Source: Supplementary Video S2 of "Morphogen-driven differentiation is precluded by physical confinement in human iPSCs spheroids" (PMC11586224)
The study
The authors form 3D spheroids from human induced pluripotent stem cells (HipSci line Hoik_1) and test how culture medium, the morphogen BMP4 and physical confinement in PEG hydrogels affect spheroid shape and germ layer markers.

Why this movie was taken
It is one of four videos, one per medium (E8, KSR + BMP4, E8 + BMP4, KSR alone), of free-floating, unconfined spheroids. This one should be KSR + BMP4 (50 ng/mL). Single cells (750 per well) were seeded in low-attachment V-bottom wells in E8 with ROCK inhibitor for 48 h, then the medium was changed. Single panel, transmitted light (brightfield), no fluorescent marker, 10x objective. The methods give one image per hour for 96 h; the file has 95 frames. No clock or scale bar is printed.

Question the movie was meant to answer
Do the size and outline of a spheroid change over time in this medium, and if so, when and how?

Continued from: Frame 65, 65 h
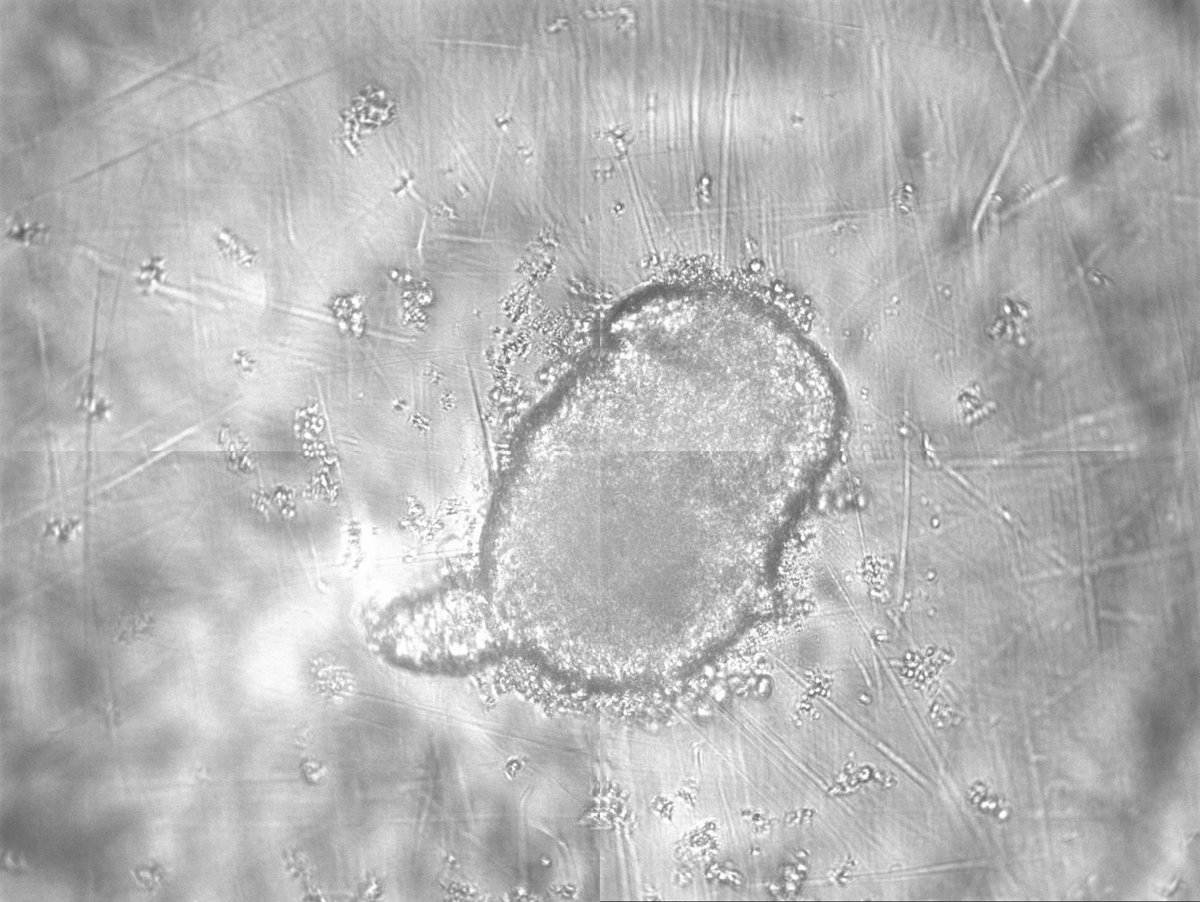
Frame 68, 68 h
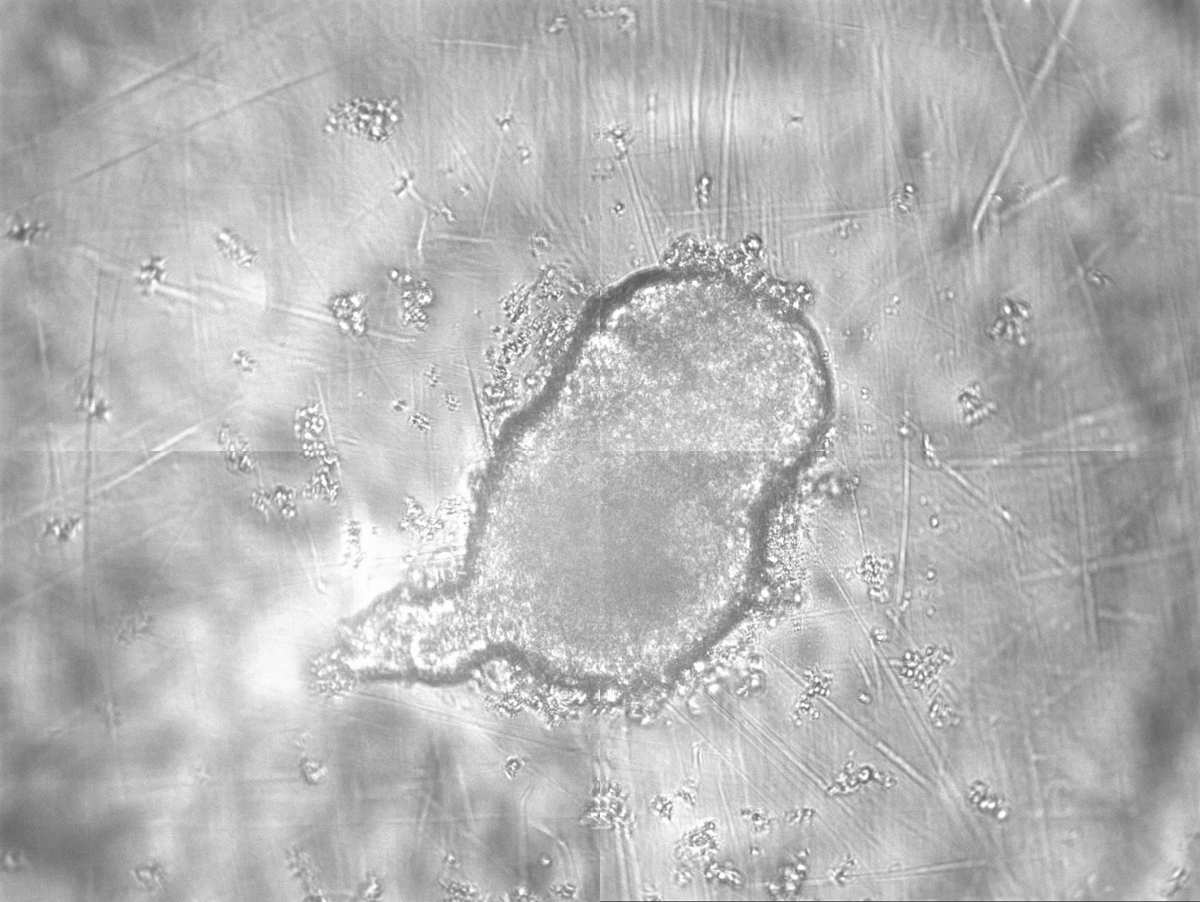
The spheroid is pulling its bud back out into a point, so the separate rounding I inferred at 65 h was short-lived. The bud's blunt end turned angular by 66 h and tapered along its lower side by 67 h. By 68 h its tip reaches, or overlaps, a small clump on the well floor. Its outer rim has faded while the notch beneath its base persists, so the bud stays joined to the body but probably has weak, uneven surface tension. Cells may be crawling or gripping the clump, yet the point formed before clear contact, so capture alone is not the cause.

The main body shifted slightly toward the bud, consistent with traction or simple drift. It also lengthened a little and developed a shallow waist, as the step on the bud-side flank sharpened opposite the existing indentation. With no clear widening, this is mainly reshaping, perhaps from uneven contractility; a slight roll could contribute. BMP4's role remains untested.

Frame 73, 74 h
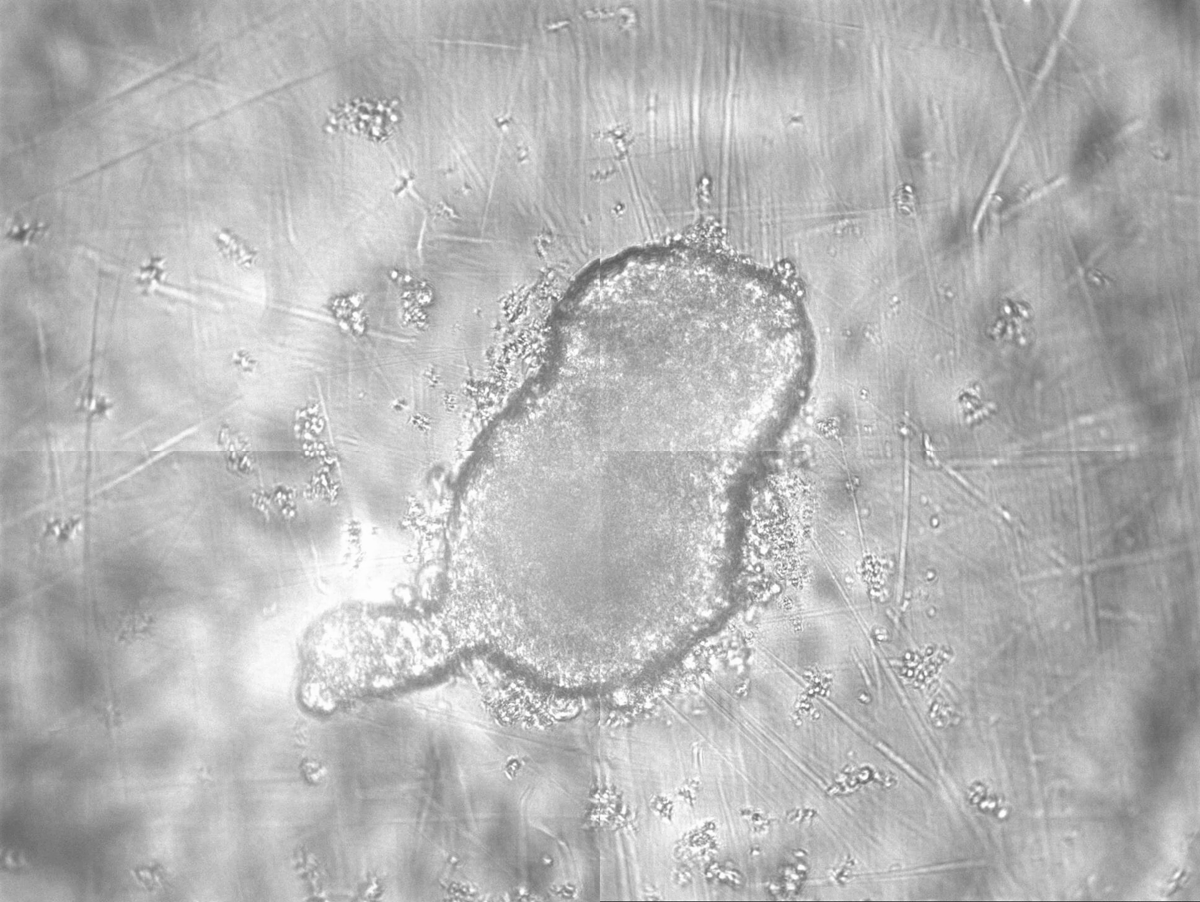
The spheroid is rounding its pointed outgrowth into a blunt, finger-like bud, so the point at 68 h was another passing shape. The tip bent sideways by 70 h, the end had blunted by 71 h, and by 74 h the flanks ran nearly parallel with a thin rim around the end. Cells there are probably regaining cohesion and surface tension. The bud hardly lengthens from its neck; its tip advances largely because bud and body shift together, which argues against a fixed anchor. Round cells at its tip may include the floor clump, captured or covered.

The main body lengthens modestly and its waist becomes clearer, giving two broad lobes without a separating rim. Growth or uneven contractility could produce this, though the dark crease inward from the step also allows a fold. As the body shifts, it partly covers loose cells ahead of it and leaves others in the indentation behind, so these cells remain poorly bound to it. None of this isolates a BMP4 effect.

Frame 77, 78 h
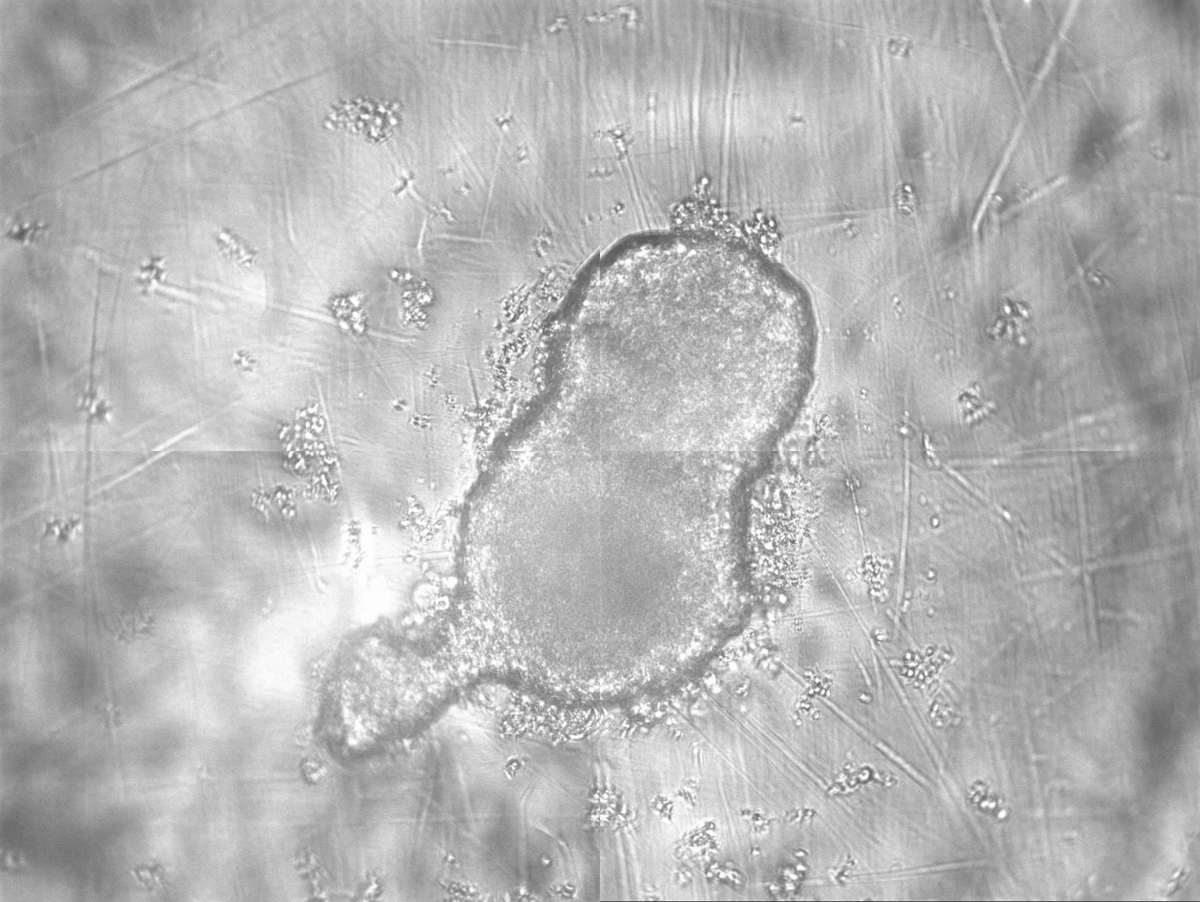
The spheroid is rounding its finger-like outgrowth into a bulb, while the main body lengthens and draws a clearer waist. The bud keeps its blunt form through 75 h, shortens and rounds around 76-77 h, and by 78 h is a squat bulb on a broad neck, swung toward the body's lower end. Its silhouette keeps the same area as at 74 h, so the change is one of shape. Cohesion and cortical tension are probably gathering its cells together. Its bright, coarse texture has become greyer and its rim broader, which suggests tighter packing or greater thickness, though defocus could look similar. The swing is more consistent with a free, flexible neck than with a fixed anchor, and a blunt corner now reaches or overlaps another floor clump.

The main body lengthens by about 6% at constant width, and its silhouette grows by a similar amount in four hours, so growth and elongation continue together. The indentations deepen on both flanks while the crease inside persists, so folding remains as plausible as uneven contractility. As the lower lobe edges away from the bud's side, it leaves round cells behind, which supports their weak attachment.

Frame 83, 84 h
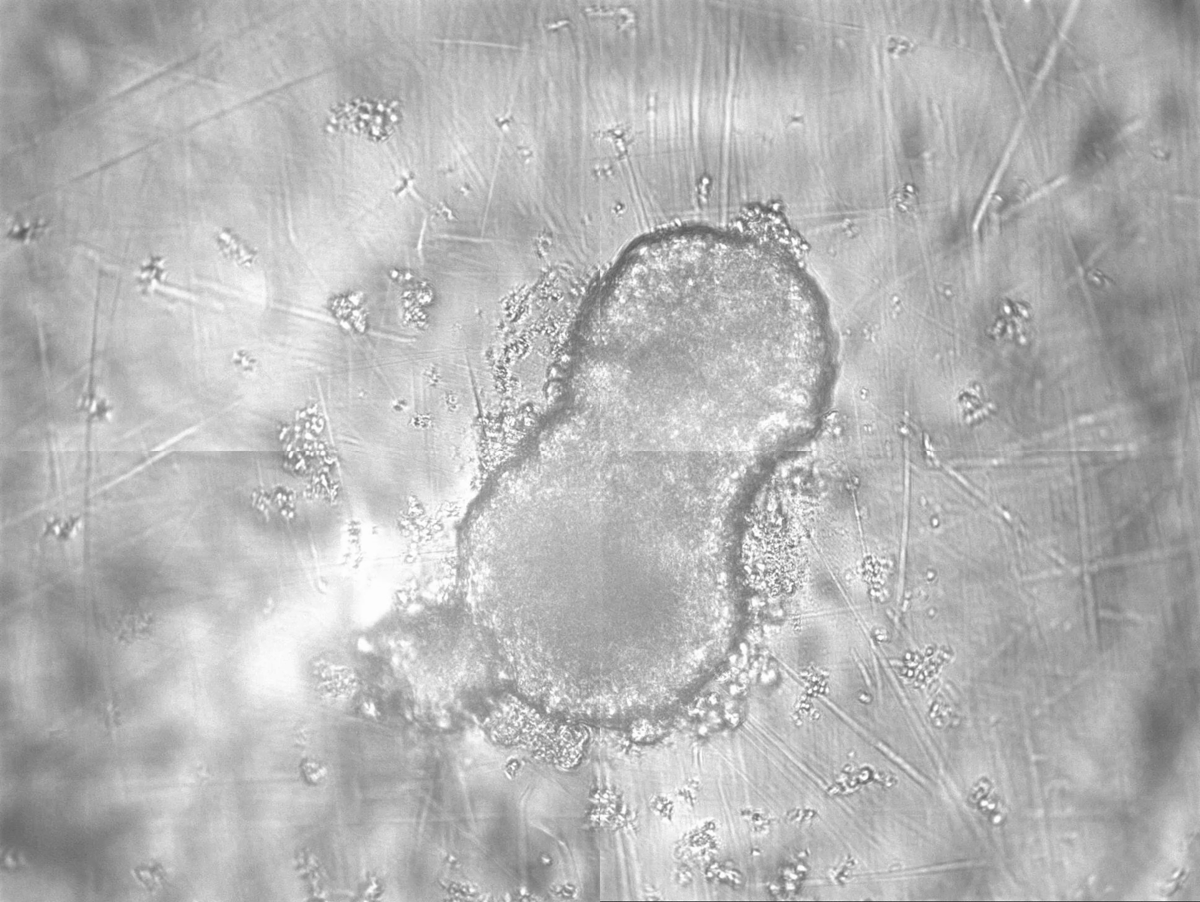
The spheroid is swinging its bud around the neck and drawing it against the main body, whose own growth is slowing. The bud swung toward the body's lower end by 79 h, with a ragged tip, rounded again by 82 h, then swung back outward at 83 h. By 84 h it is a short, ragged-edged mass with little distinct rim and round cells at its edge. Its silhouette is about as large as at 78 h, so nothing shows that it is losing tissue. A few cells at its margin may be loosening, but a bud tipping above or below the body would also look short and weakly outlined. The repeated swinging again argues for a flexible neck.

The main body lengthens by about 4% with little gain in area and no gain in width, while the upper lobe keeps almost the same tilt. The waist deepens mainly on the flank opposite the bud, so bending and uneven contractility probably outweigh growth here. More large, round cells line the lower margin, either shed locally or gathered there. BMP4-driven loosening remains untested.

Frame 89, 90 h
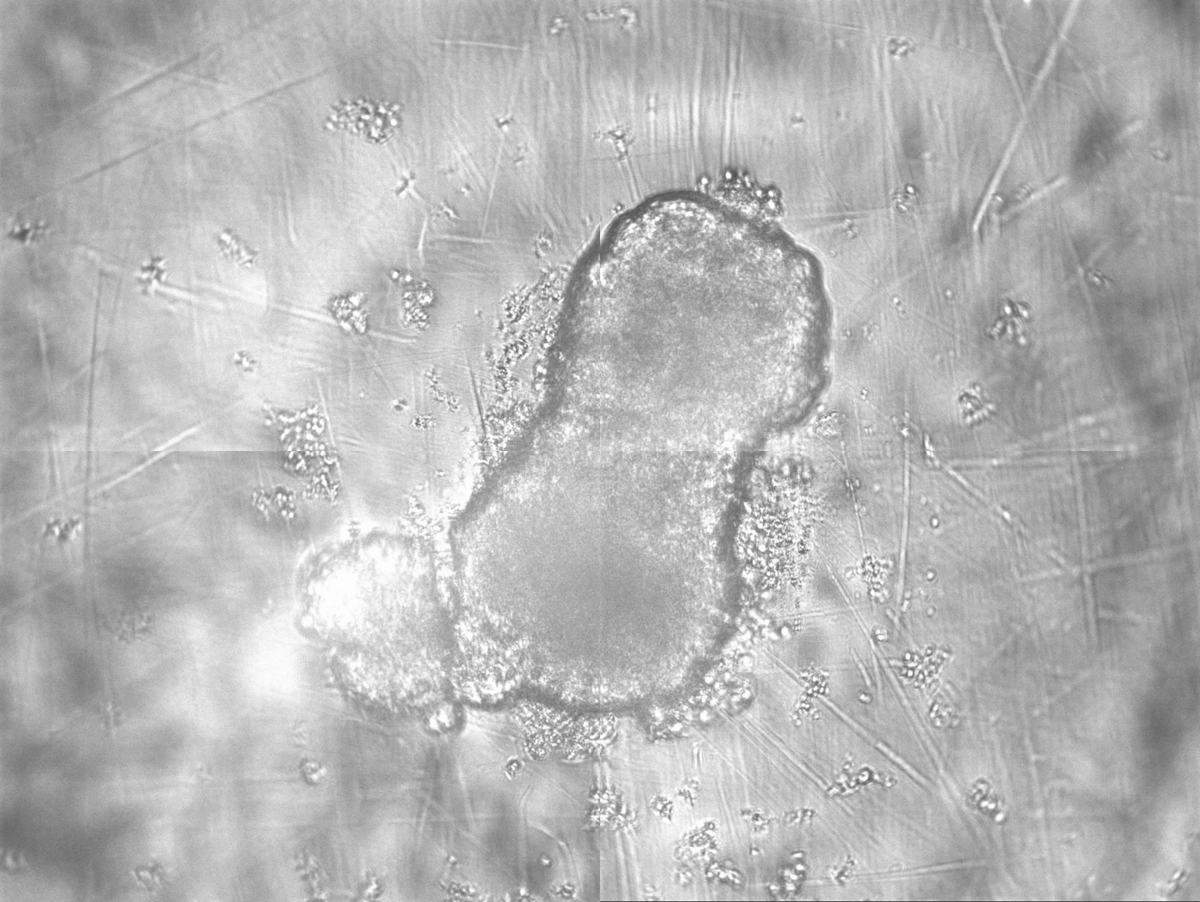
The spheroid is turning its bud outward and showing it as a coherent, lumpy mass, while the main body has almost stopped growing. The bud reappears broad and bright by 85 h, swings up along the flank as a rounded bulb by 86-87 h, dips slightly at 88-89 h, and has a notched, two-part outline by 90 h. Its silhouette nearly doubles in these six hours, with an abrupt step by 86-87 h. That is too fast for division alone, so reorientation on a flexible neck probably brings more of it into view, perhaps with tissue passing out through the neck.

The coarse, bright tissue inside the body's corner at the bud's base stands out as a wedge from 85 h, once the bud no longer lies across it. The dark boundary between it and the bud sharpens, softens, then sharpens again, so this may be overlap or a deepening neck, not separation.

The main body lengthens by only a few percent with no measurable gain in area, and its waist stays indented on both flanks, more deeply opposite the bud. The round cells at its upper end travel with it, unlike the clumps along its flanks, and so are probably attached. BMP4's role stays untested.

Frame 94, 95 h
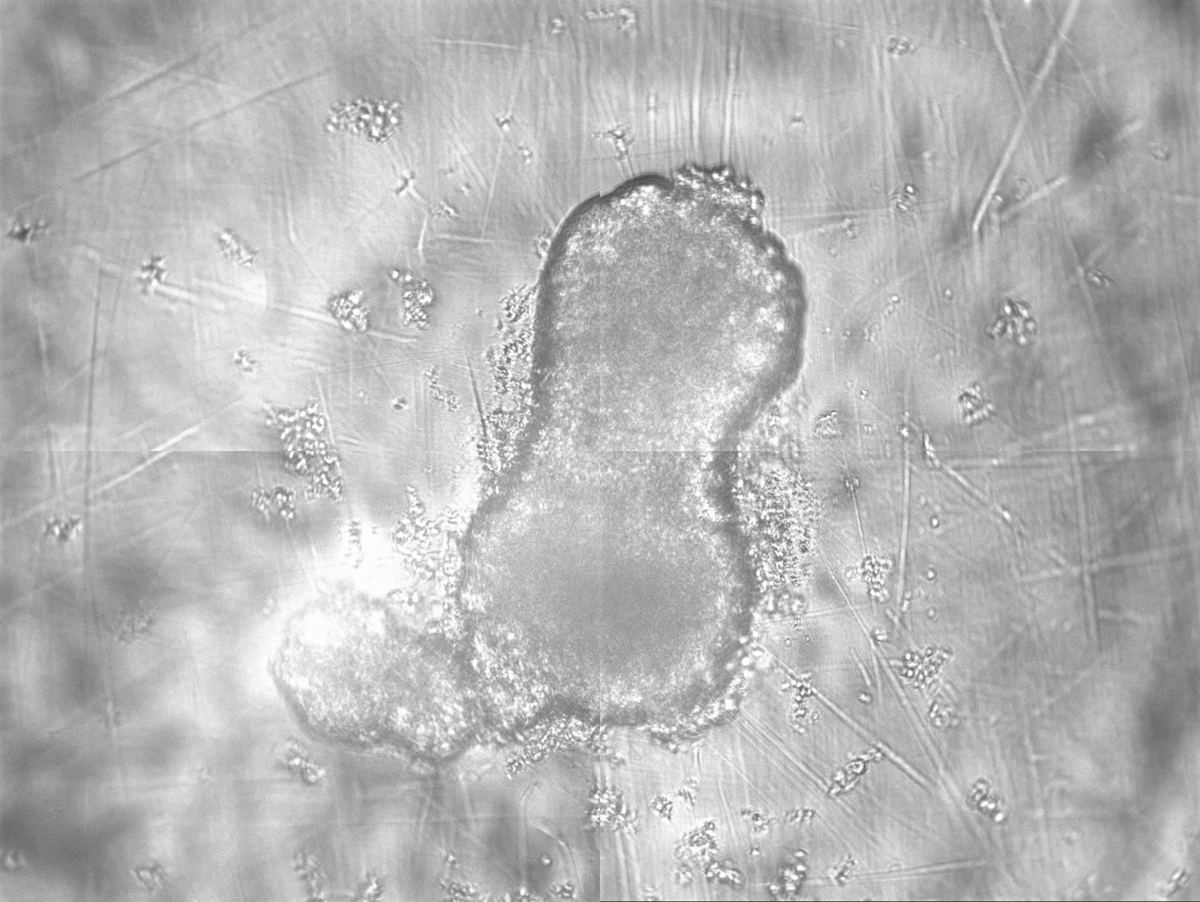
The spheroid ends this stretch as two rounded lobes with a bud, still one connected tissue, its main body reshaping without growing. The upper lobe swings about eight degrees toward the bud's side, almost all of it between 94 and 95 h, and its cap of round cells travels with it. The step on the opposite flank smooths by 92 h, then returns as a sharper, deeper notch by 95 h. The bud-side flank keeps its shallower indentation, so the waist stays two-sided and becomes narrower. Uneven contractility or bending along a fold could do this; the speed of the swing favours bending or a slight roll over growth. Neither lobe clearly widens.

The bud swings down by 91 h and stretches outward by 93 h, keeping the large silhouette it had at 90 h. The dark boundary at its base gives way to coarse, bright tissue running into the body, so that boundary was probably overlap rather than a deepening neck.

Over 95 h, the outline departed far more from a ball than size alone would predict. Uneven cohesion and tension fit, but neither these forces nor BMP4 signalling is reported by brightfield.

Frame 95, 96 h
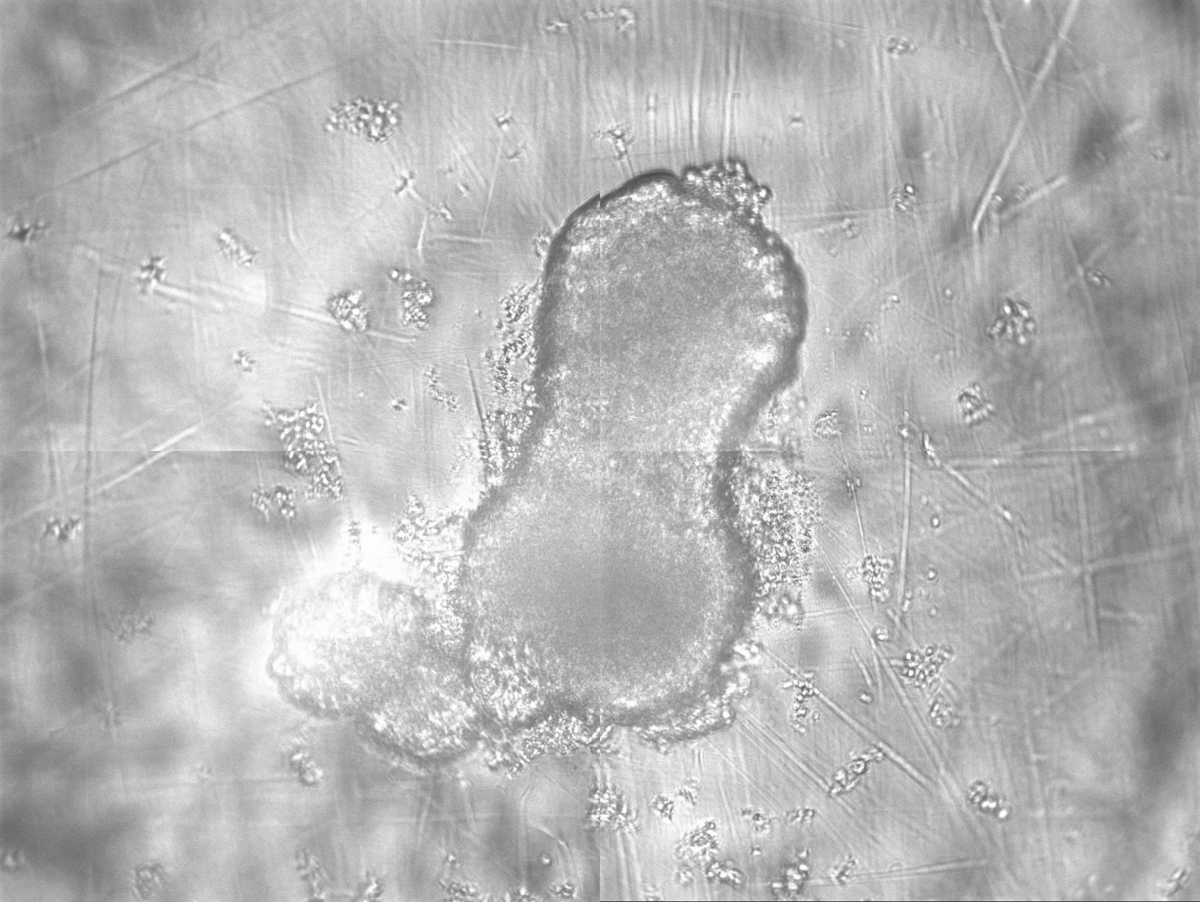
The spheroid keeps its two-lobed body while its bud changes shape once more, so the final hour brings reorganisation without measurable growth of the body. The bud's stretched outer end becomes a rounded upper part, divided by a fresh notch from a smaller lower part, much like its two-part outline at 90 h. Local rounding by cohesion and cortical tension could do this, but so could the bud turning on its flexible neck, and the return of an earlier form within an hour favours turning. The body's rim now runs farther down between bud and body, yet coarse tissue still joins them below, so the bud has not visibly separated.

The waist persists on both sides and is as narrow as an hour ago. Opposite the bud, the sharp notch relaxes into a smooth curve of nearly the same depth, as its lower edge rounds off; surface tension could smooth a kink this quickly. Neither lobe widens, and the round cells capping the upper lobe stay with it.

In this study's other free-floating spheroids, identified here only by video order, the one presumed to be in KSR alone also elongates and buds, while the one presumed to be in E8 + BMP4 stays round. BMP4 therefore looks neither necessary nor sufficient for losing the ball shape, with one spheroid per medium.

